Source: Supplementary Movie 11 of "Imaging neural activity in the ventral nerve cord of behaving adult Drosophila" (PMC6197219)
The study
The authors open the dorsal thorax of adult Drosophila and record neural activity in the nerve cord and neck (cervical) connective by 2-photon microscopy while the tethered fly moves its legs on an air-supported ball.

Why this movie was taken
It is an example recording from one left-right pair of descending neurons, A1 (DNa01), whose axons project to leg neuromeres. Genotype A1>GCaMP6s; tdTomato, adult female. Top left: raw coronal (x-z) sections of the left and right axons in the connective, outlined in white (ROIs); GCaMP6s (cyan) reports calcium, tdTomato (red) is the activity-independent reference. Bottom left: side-view infrared video of the fly on the ball, with clock. Right, top to bottom: %ΔR/R (GCaMP6s/tdTomato ratio change) for right and left neurons, then forward (red), sideways (blue) and rotational (green) velocity from ball motion; the dashed vertical line marks the current time. Negative sideways and rotational values mean leftward. Coronal imaging was at 6-9 Hz, behaviour video about 30 fps. Clock runs 1.13 to 46.44 s. No scale bar.

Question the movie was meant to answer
How, if at all, does the activity of each A1 neuron relate to what the fly is doing, and do the left and right neurons behave alike?

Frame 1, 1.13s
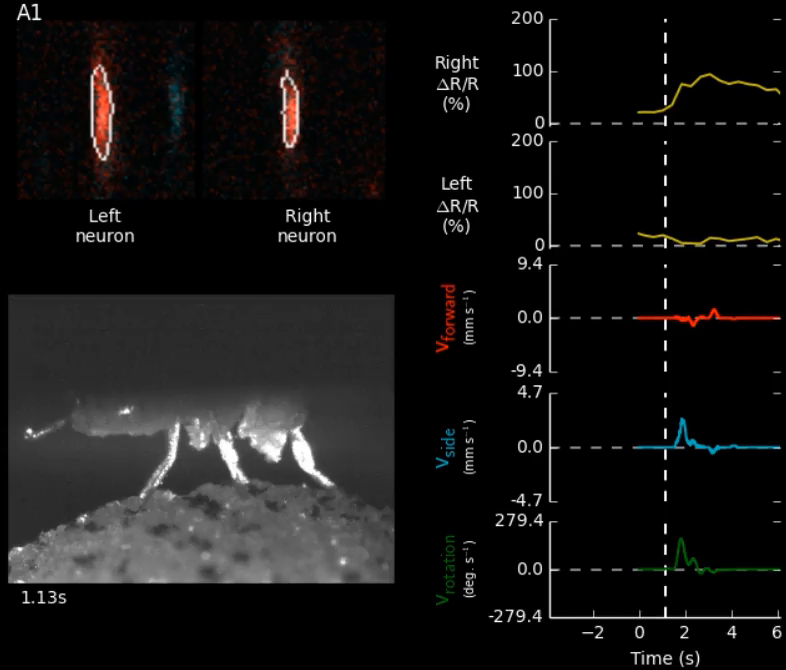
The DNa01 pair are descending neurons, one per side, with cell bodies in the brain and axons that run through the neck connective to the leg neuromeres. There they can influence the premotor and motor circuits that set each leg's stepping, so unequal drive from the two sides could steer the fly. Spikes travelling down an axon open voltage-gated calcium channels, and GCaMP6s brightens as it binds the calcium that enters. Dividing by tdTomato corrects for movement of the axon as the fly moves. GCaMP6s decays over a second or more, so ΔR/R smooths and outlasts the spiking behind it. The recording tests whether each axon's calcium follows walking in general or one direction of turning.

At this moment the fly is standing, its visible legs planted on the ball and all three velocities at zero. Both axons are near rest: tdTomato dominates each cross-section, and ΔR/R is only about 20-30% on both sides. The right neuron is just beginning to climb. The plotted traces ahead of the time line show it reaching about 95% around a brief rightward turn and sidestep, while the left stays low. That hints at side-specific steering, but one event cannot establish it.

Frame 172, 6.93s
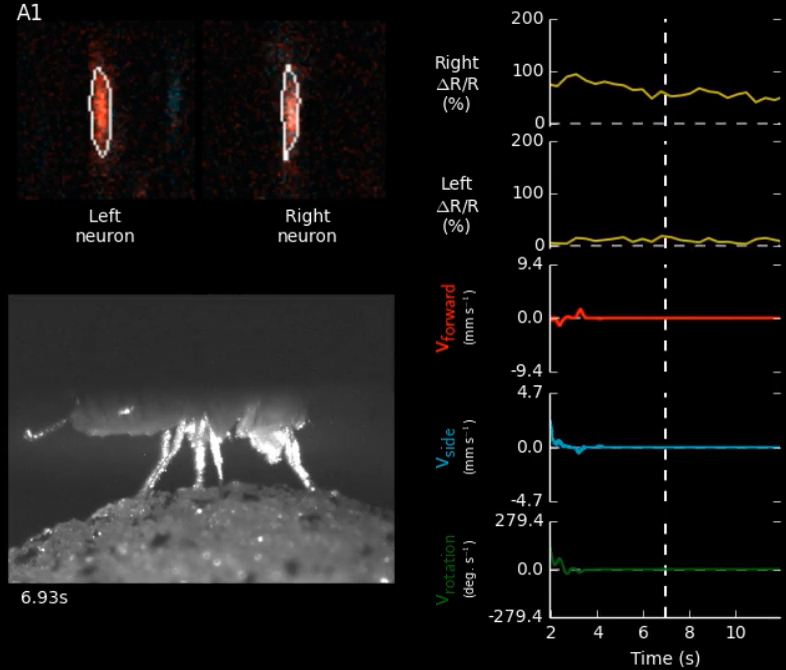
The right DNa01 axon was driven during a rightward turn while its left partner stayed quiet, which fits drive on the side the fly turns toward. As the fly stepped and swung a foreleg off the ball, rotation peaked near 180°/s at about 1.8 s together with a rightward sidestep. Right ΔR/R rose from about 25% to 75% by then, while the left dipped to about 5%. Forward speed barely changed, so this event favours turning or sidestepping over forward walking, but cannot separate those two. The first legs move at about 1.45 s, close to the first raised calcium point; with points only every 0.4 s, which came first is open.

Right calcium peaked near 95% around 3 s, after most of the rotation, while smaller leg movements continued. The fly has since kept its feet planted for more than 3 s, repeatedly extending and retracting its proboscis, yet the right axon remains near 55-60%. GCaMP6s decay alone should be faster, so low-rate firing or slow calcium clearance probably contributes; a raised signal need not mean ongoing turning.

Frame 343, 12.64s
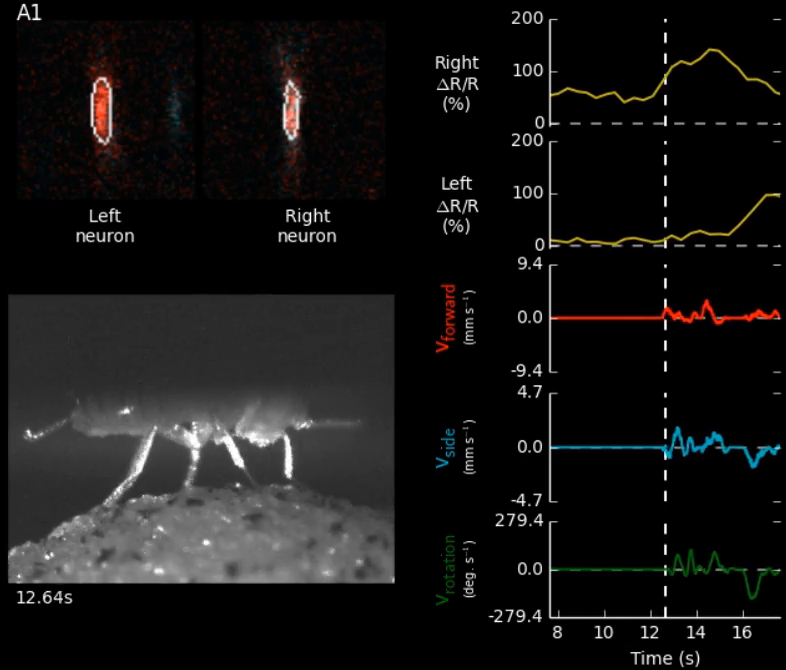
The right DNa01 axon is being recruited again as the fly leaves a long stand. Right ΔR/R climbs from about 50% near 12.1 s to almost 90% now, while the left stays near 10%. The ball has only just begun to move, mainly forward with slight leftward drift, and the legs, which held their stance until about 12.25 s, have stepped into a new one with a foreleg reaching forward. Rotation is still near zero. The first raised calcium point falls at about the same time as those first leg movements, so right-side drive probably begins around walking onset; the 0.4 s sampling cannot show that it leads.

While the fly stood, the right signal wandered between about 40 and 65% with no ball movement. The fly kept extending and retracting its proboscis roughly once a second, but neither axon rose consistently with these extensions. The upcoming trace falls from about 140% to 55% in roughly 3 s, so slow clearance, offered earlier, is a weaker explanation for this plateau; low-rate firing or a drifting baseline fits better. That trace also shows the left axon rising with a leftward turn near 16.4 s, which would mirror the right axon's pattern.

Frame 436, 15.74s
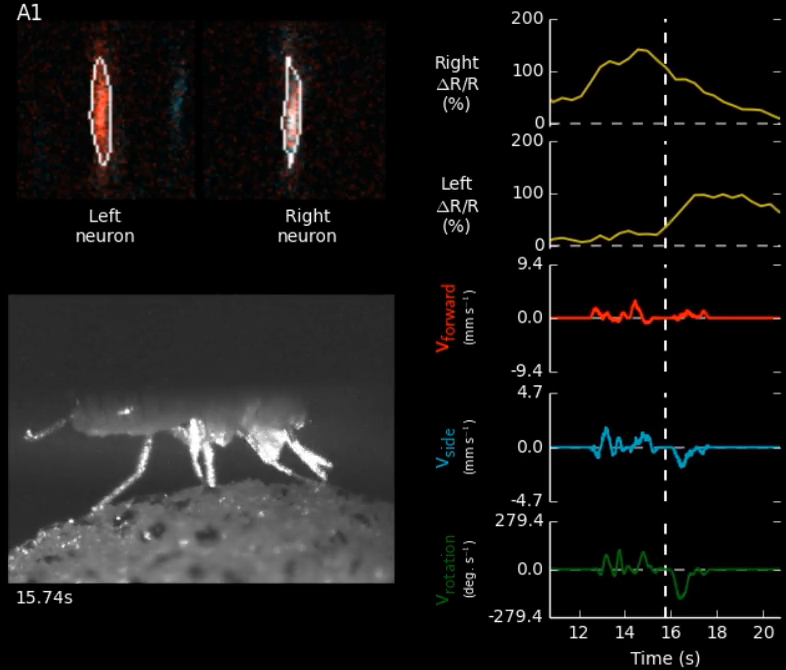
The right DNa01 axon was strongly driven through a bout of rightward stepping, and drive is now shifting to its left partner. As the legs stepped, rotation came in three rightward pulses of roughly 80-115°/s between about 13 and 15 s, with mostly rightward sidestepping. Right ΔR/R climbed to about 120%, then 140% near 14.7 s, and GCaMP6s became prominent in that axon. The indicator probably merged separate spike bursts into one hump, so the trace cannot show whether firing followed each pulse.

The left axon stayed below about 30% even as forward speed reached roughly 3 mm/s, so general walking drive explains the pair poorly; turning and sidestepping remain tied together.

The fly paused for about half a second, extending its proboscis, and a foreleg is only now starting to lift. Right calcium has fallen to about 105%, while the left is rising, to about 35%. The left's first clearly raised point coincides with this foreleg lift, so left drive could belong to the start of stepping as much as to the coming left turn, and the 0.4 s spacing of calcium points cannot show which leads.

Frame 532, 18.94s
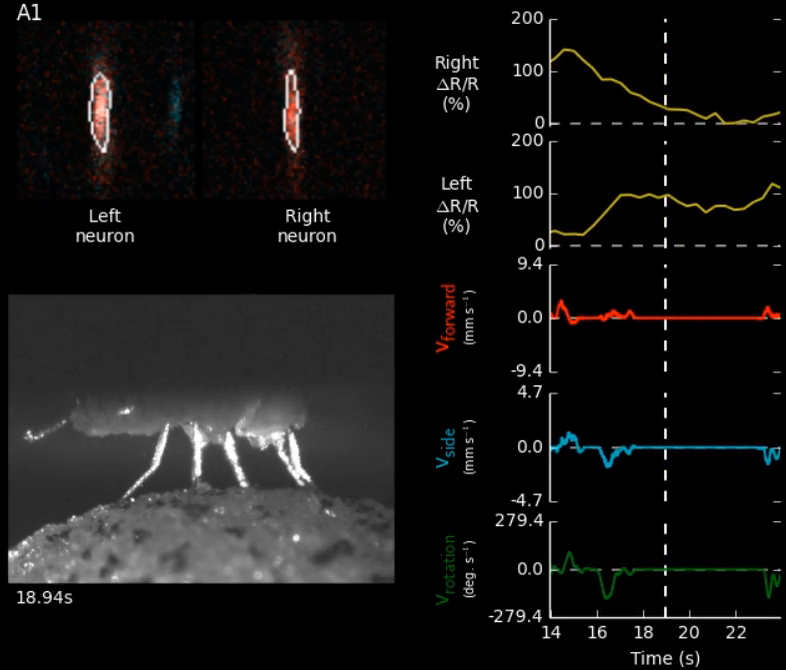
The left DNa01 axon has now done what its right partner did earlier. As the fly stepped and swung its legs, it turned left, peaking near 160°/s at about 16.4 s with a leftward sidestep, and left ΔR/R climbed from about 35% to nearly 100% by 17 s. Right calcium kept falling, apart from a brief shoulder near 85%, so the same fly recruits whichever axon matches its turn. Turning and sidestepping remain coupled.

The fly has stood on all visible legs since about 17.6 s, yet the left axon holds near 95% while the right has dropped to about 30%. If both axons clear calcium similarly, slow decay cannot explain the left plateau; continued left firing probably does. Whole-cell recordings complicate this, since DNa01 was hyperpolarised when a fly briefly stopped (PMC12279373), so the plateau is not settled. The right axon has also fallen below its earlier standing plateau, arguing against a fixed raised baseline there. Perhaps a directional bias outlasts the turn without being converted into steps: in the same recordings the related DNa02 still carried odour-evoked steering signals in immobile flies. Two proboscis extensions, near 17.7 and 18.3 s, seem too brief to explain the plateau.

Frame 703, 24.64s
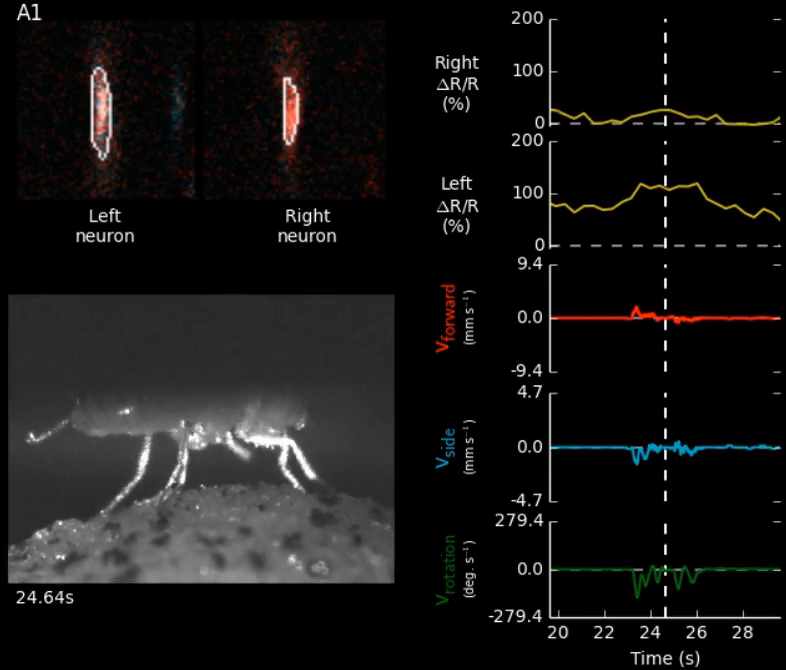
The left DNa01 axon is driven again as the fly resumes walking and turns left, repeating the earlier match between active side and turn direction. Left ΔR/R sagged from about 97% to 65-75% while the fly stood. It reached about 85% by 22.8 s, just before the first legs moved at about 22.9 s, and almost 120% as rotation peaked near 145°/s at about 23.4 s. That early step of about 13% is no larger than the signal's changes during other stands, so it does not show that left drive precedes stepping; the main rise came with the steps.

Right calcium drained almost to zero before rising only to about 25%, perhaps weak shared walking drive. The left axon's elevated signal while standing is unlikely to reflect mouthpart movement, since it fell while the fly repeatedly extended its proboscis, at about 19.8, 20.5 and 21.8 s.

The third leftward rotation pulse, near 24.3 s, brought little sidestep while left calcium stayed near 110%. That leans toward turning, but slow GCaMP6s cannot assign firing to individual pulses. A leg is now lifted between pulses.

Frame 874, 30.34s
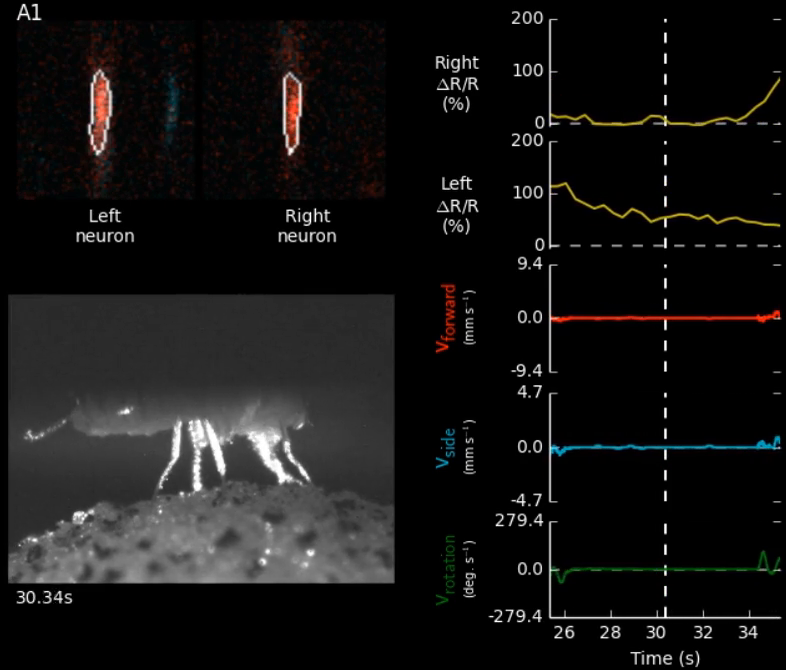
The left DNa01 axon is relaxing after finishing its turn, while its right partner is nearly silent. Two more leftward pulses, near 25.2 and 25.8 s, came with near-zero or slightly backward forward velocity and little sidestep. Left ΔR/R stayed around 110-120% and the right fell from about 25% toward baseline, so forward walking explains the left drive poorly and turning remains the best fit.

Ball movement stopped near 26 s and left calcium began falling at about the same time. It dropped to about 80% by 26.8 s and 75% by 27.5 s, although the fly was still reaching and waving its forelegs ahead, off the ball, until about 27.4 s. Moving the forelegs without stepping therefore does not sustain it.

Left calcium has since levelled near 50-60%, fluctuating by about 10%, with the legs still and the proboscis extending now and then, while the right sits near zero apart from a small bump. This mirrors the right axon's plateau after its first turn. Probably low-rate firing persists on the side last used, though incomplete calcium clearance is still possible.

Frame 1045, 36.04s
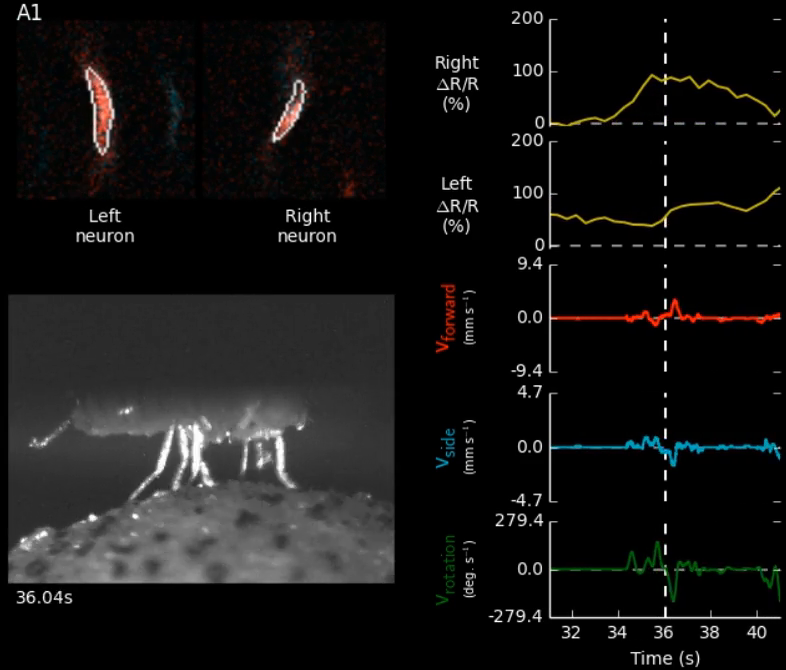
The right DNa01 axon has been recruited for a new bout of right turns, and control is now passing to its left partner. After standing until about 34 s, the fly stepped and turned right in three pulses, the largest near 160°/s at about 35.7 s. Right ΔR/R rose from near zero to about 95%, while the left kept sagging to about 40%. Forward velocity stayed small and changed sign, so walking speed explains the right drive poorly.

Right calcium had reached only about 15-20% when the legs and ball began to move at about 34.05 s, no more than the bumps it showed while the fly stood, so its climb essentially accompanies stepping. The plotted velocities start about 0.3 s later than the ball visibly moves, so a calcium rise ahead of plotted rotation need not be ahead of the turn.

Left calcium is now rising, to about 55%, as rotation crosses zero toward the leftward peak plotted at 36.4 s. Right calcium remains near 85%; this overlap probably reflects slow GCaMP6s decay or lingering right firing rather than equal steering drive. The left axon's prolonged elevation while standing still suggests low-rate firing.

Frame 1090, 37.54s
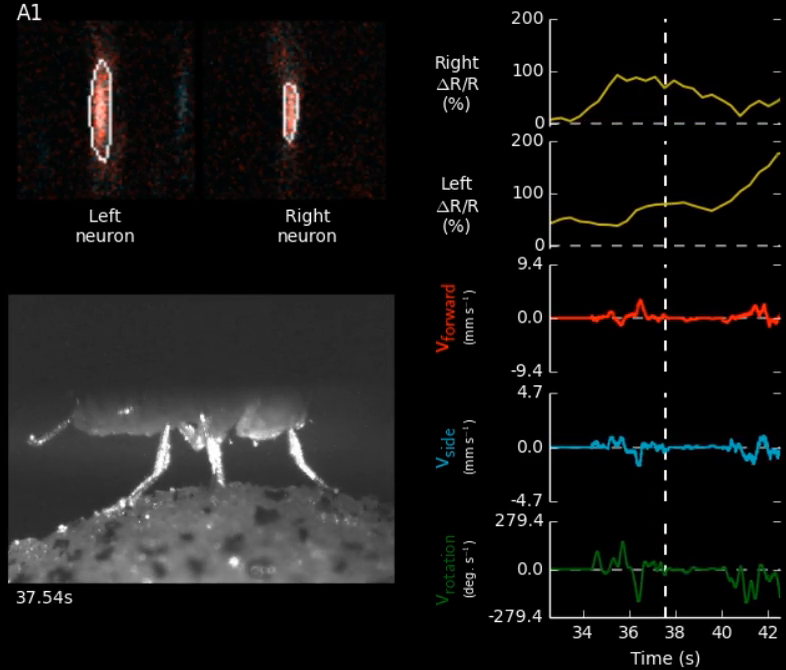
The left DNa01 axon was recruited for a brief, sharp left turn, but its right partner stayed active enough that the pair now carries similar calcium. As the fly stepped and swung a foreleg forward, rotation peaked near 190°/s leftward at about 36.4 s, with a leftward sidestep and about 3 mm/s forward speed. Left ΔR/R rose from about 55% to 80%, a modest gain for so fast a turn. GCaMP6s probably integrates the spikes of a short burst, so its size need not scale with peak turning speed.

Right calcium held near 85-90% through this turn and has only now slipped to about 70%. Slow decay alone fits a flat plateau poorly; continued right firing is likely, perhaps linked to the weak rightward rotation, up to about 50°/s, that followed. Shared forward drive is possible too, but the left axon stayed quiet at similar speed earlier. The fly has now planted its lifted foreleg and nearly stopped.

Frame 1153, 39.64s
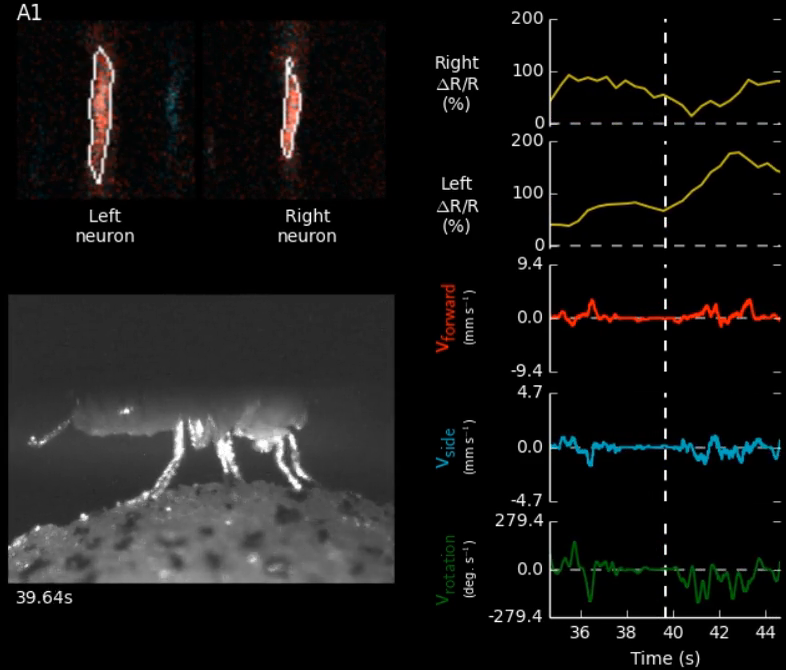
Both DNa01 axons are winding down together as the fly pauses between turns. The fly first brings a middle leg and its other foreleg into a new stance by about 38.5 s, while ball velocities stay close to zero. Right ΔR/R slips from about 80% just after 37.9 s to 50-55%, and the left falls from about 83% to just under 70%. Small postural steps therefore do not strongly recruit either neuron, and neither axon's calcium clearly follows the partial proboscis extension between about 37.7 and 38.6 s.

Because both axons were driven just before this pause, both remain raised. This fits elevation following recent use, whether from tapering low-rate firing or lingering calcium, and makes a purely one-sided standing bias less general.

The fly's legs and the ball have just begun to shift again. Left calcium is at its low point, before the leftward pulses and rise toward 180% plotted ahead, so here the left rise does not clearly precede leg movement.

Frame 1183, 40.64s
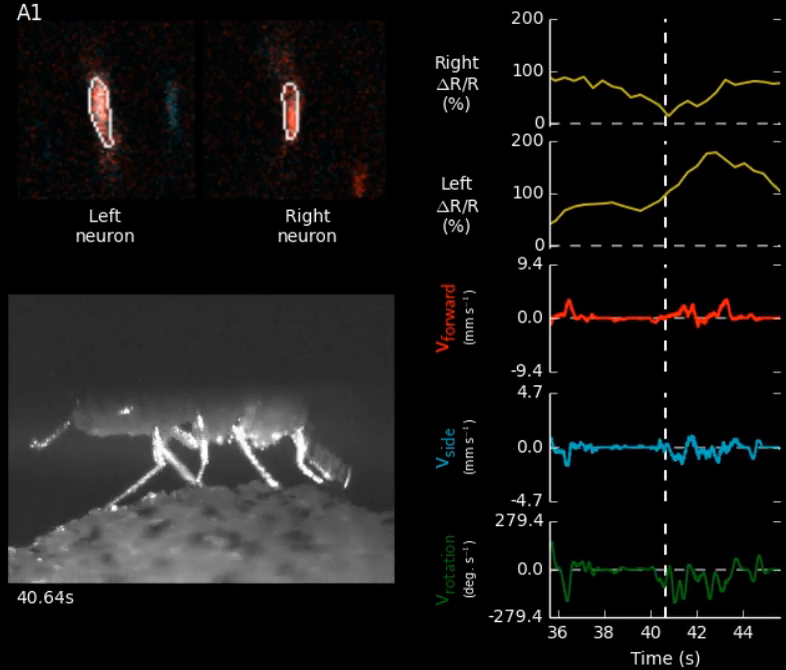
The left DNa01 axon is being recruited again while its right partner falls silent, so the pair's similar signals separate as the fly moves from pause into a left turn. Left ΔR/R climbs from just under 70% to about 95-100%, while the right drops from about 55% to roughly 20%. The legs and the ball start moving together at about 39.65 s, and a foreleg swings by about 39.9 s. Plotted velocities stay small until leftward rotation becomes clear around 40.3 s and reaches nearly 100°/s, with a foreleg swinging again now.

Sidestepping is small and inconsistent and forward speed stays near zero, so turning explains the left rise better than either. The right axon's fall during stepping also argues against shared walking drive. Its drive has probably been withdrawn; active inhibition from the left-turn circuit is possible but untested here. Both axon cross-sections shorten together, probably from tissue movement, which the tdTomato ratio largely corrects. The left rise overlaps stepping, so its lead remains unproven.

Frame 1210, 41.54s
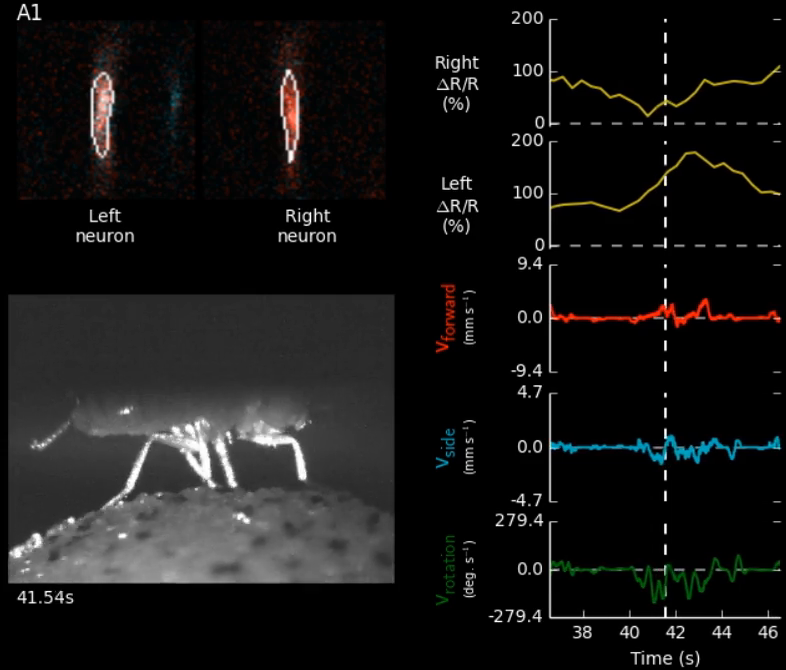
The left DNa01 axon is driven harder as the fly moves into vigorous left-turning steps, still in line with drive on the side it turns toward. Left ΔR/R climbs steadily from about 95-100% to 135-140% while leftward rotation deepens into peaks of roughly 180-190°/s at about 41.0 and 41.3 s. A hindleg swings near 41.1 s and the forelegs flex and then reach forward, so full stepping is now under way. Rotation has briefly returned near zero, yet left calcium shows no matching dip, probably because GCaMP6s sums the bursts.

The right axon bottoms out near 15% around 40.8 s, then recovers to about 40-45% during the leftward pulses. Its partner's turn therefore does not keep it silent. Forward speed rises to about 2 mm/s over the same period, so weak shared walking drive is plausible and was dismissed too firmly in the last note. Leftward sidestepping, just over 1 mm/s, also accompanies these pulses, so turning is not isolated here.

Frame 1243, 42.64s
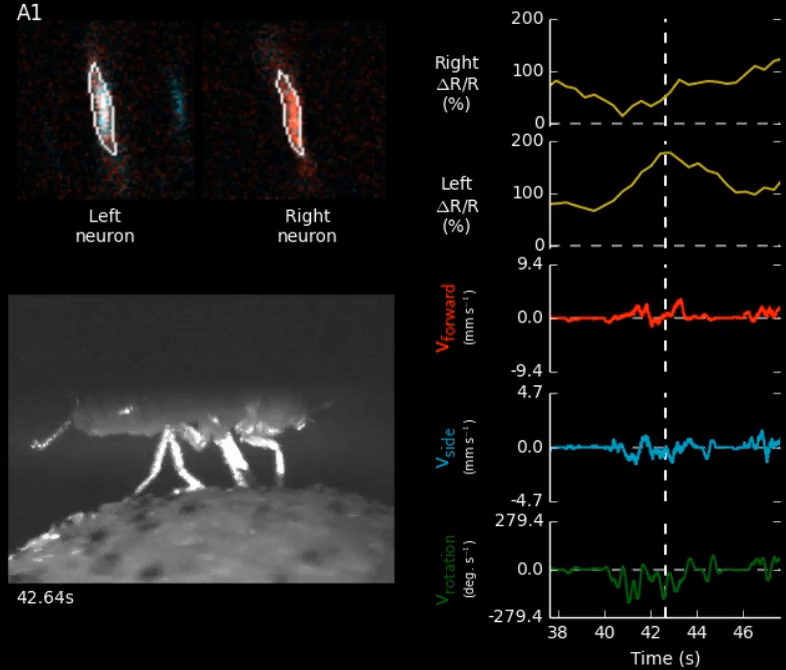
The left DNa01 axon reaches its highest calcium so far as left-turning steps continue. Left ΔR/R climbs from about 140% to nearly 180% and levels off around now, with GCaMP6s prominent in its cross-section. The legs keep cycling, a hindleg stretching back, swinging at about 42.4 s and landing, as leftward pulses reach only about 65°/s near 42.1 s and 160-170°/s near 42.6 s. These are no faster than the preceding pulses, so the larger signal probably reflects summed bursts from an already raised level.

Forward velocity falls from about +2 to roughly −1.5 mm/s near 42.1 s without interrupting the left rise, strengthening turning over forward walking. Sidestepping accompanies the pulses to the left, but the left axon also kept climbing through a rightward sidestep of about 1 mm/s near 41.8 s.

The right axon hovers near 35-45%, then starts up to about 55% while forward speed is still near zero, so forward drive, which I favoured last time, explains this climb poorly. General stepping drive or preparation for the upcoming rightward pulses remains possible. Its shallow dip near 42 s is uncertain, as tissue movement briefly leaves only a small piece of that axon in its outline.

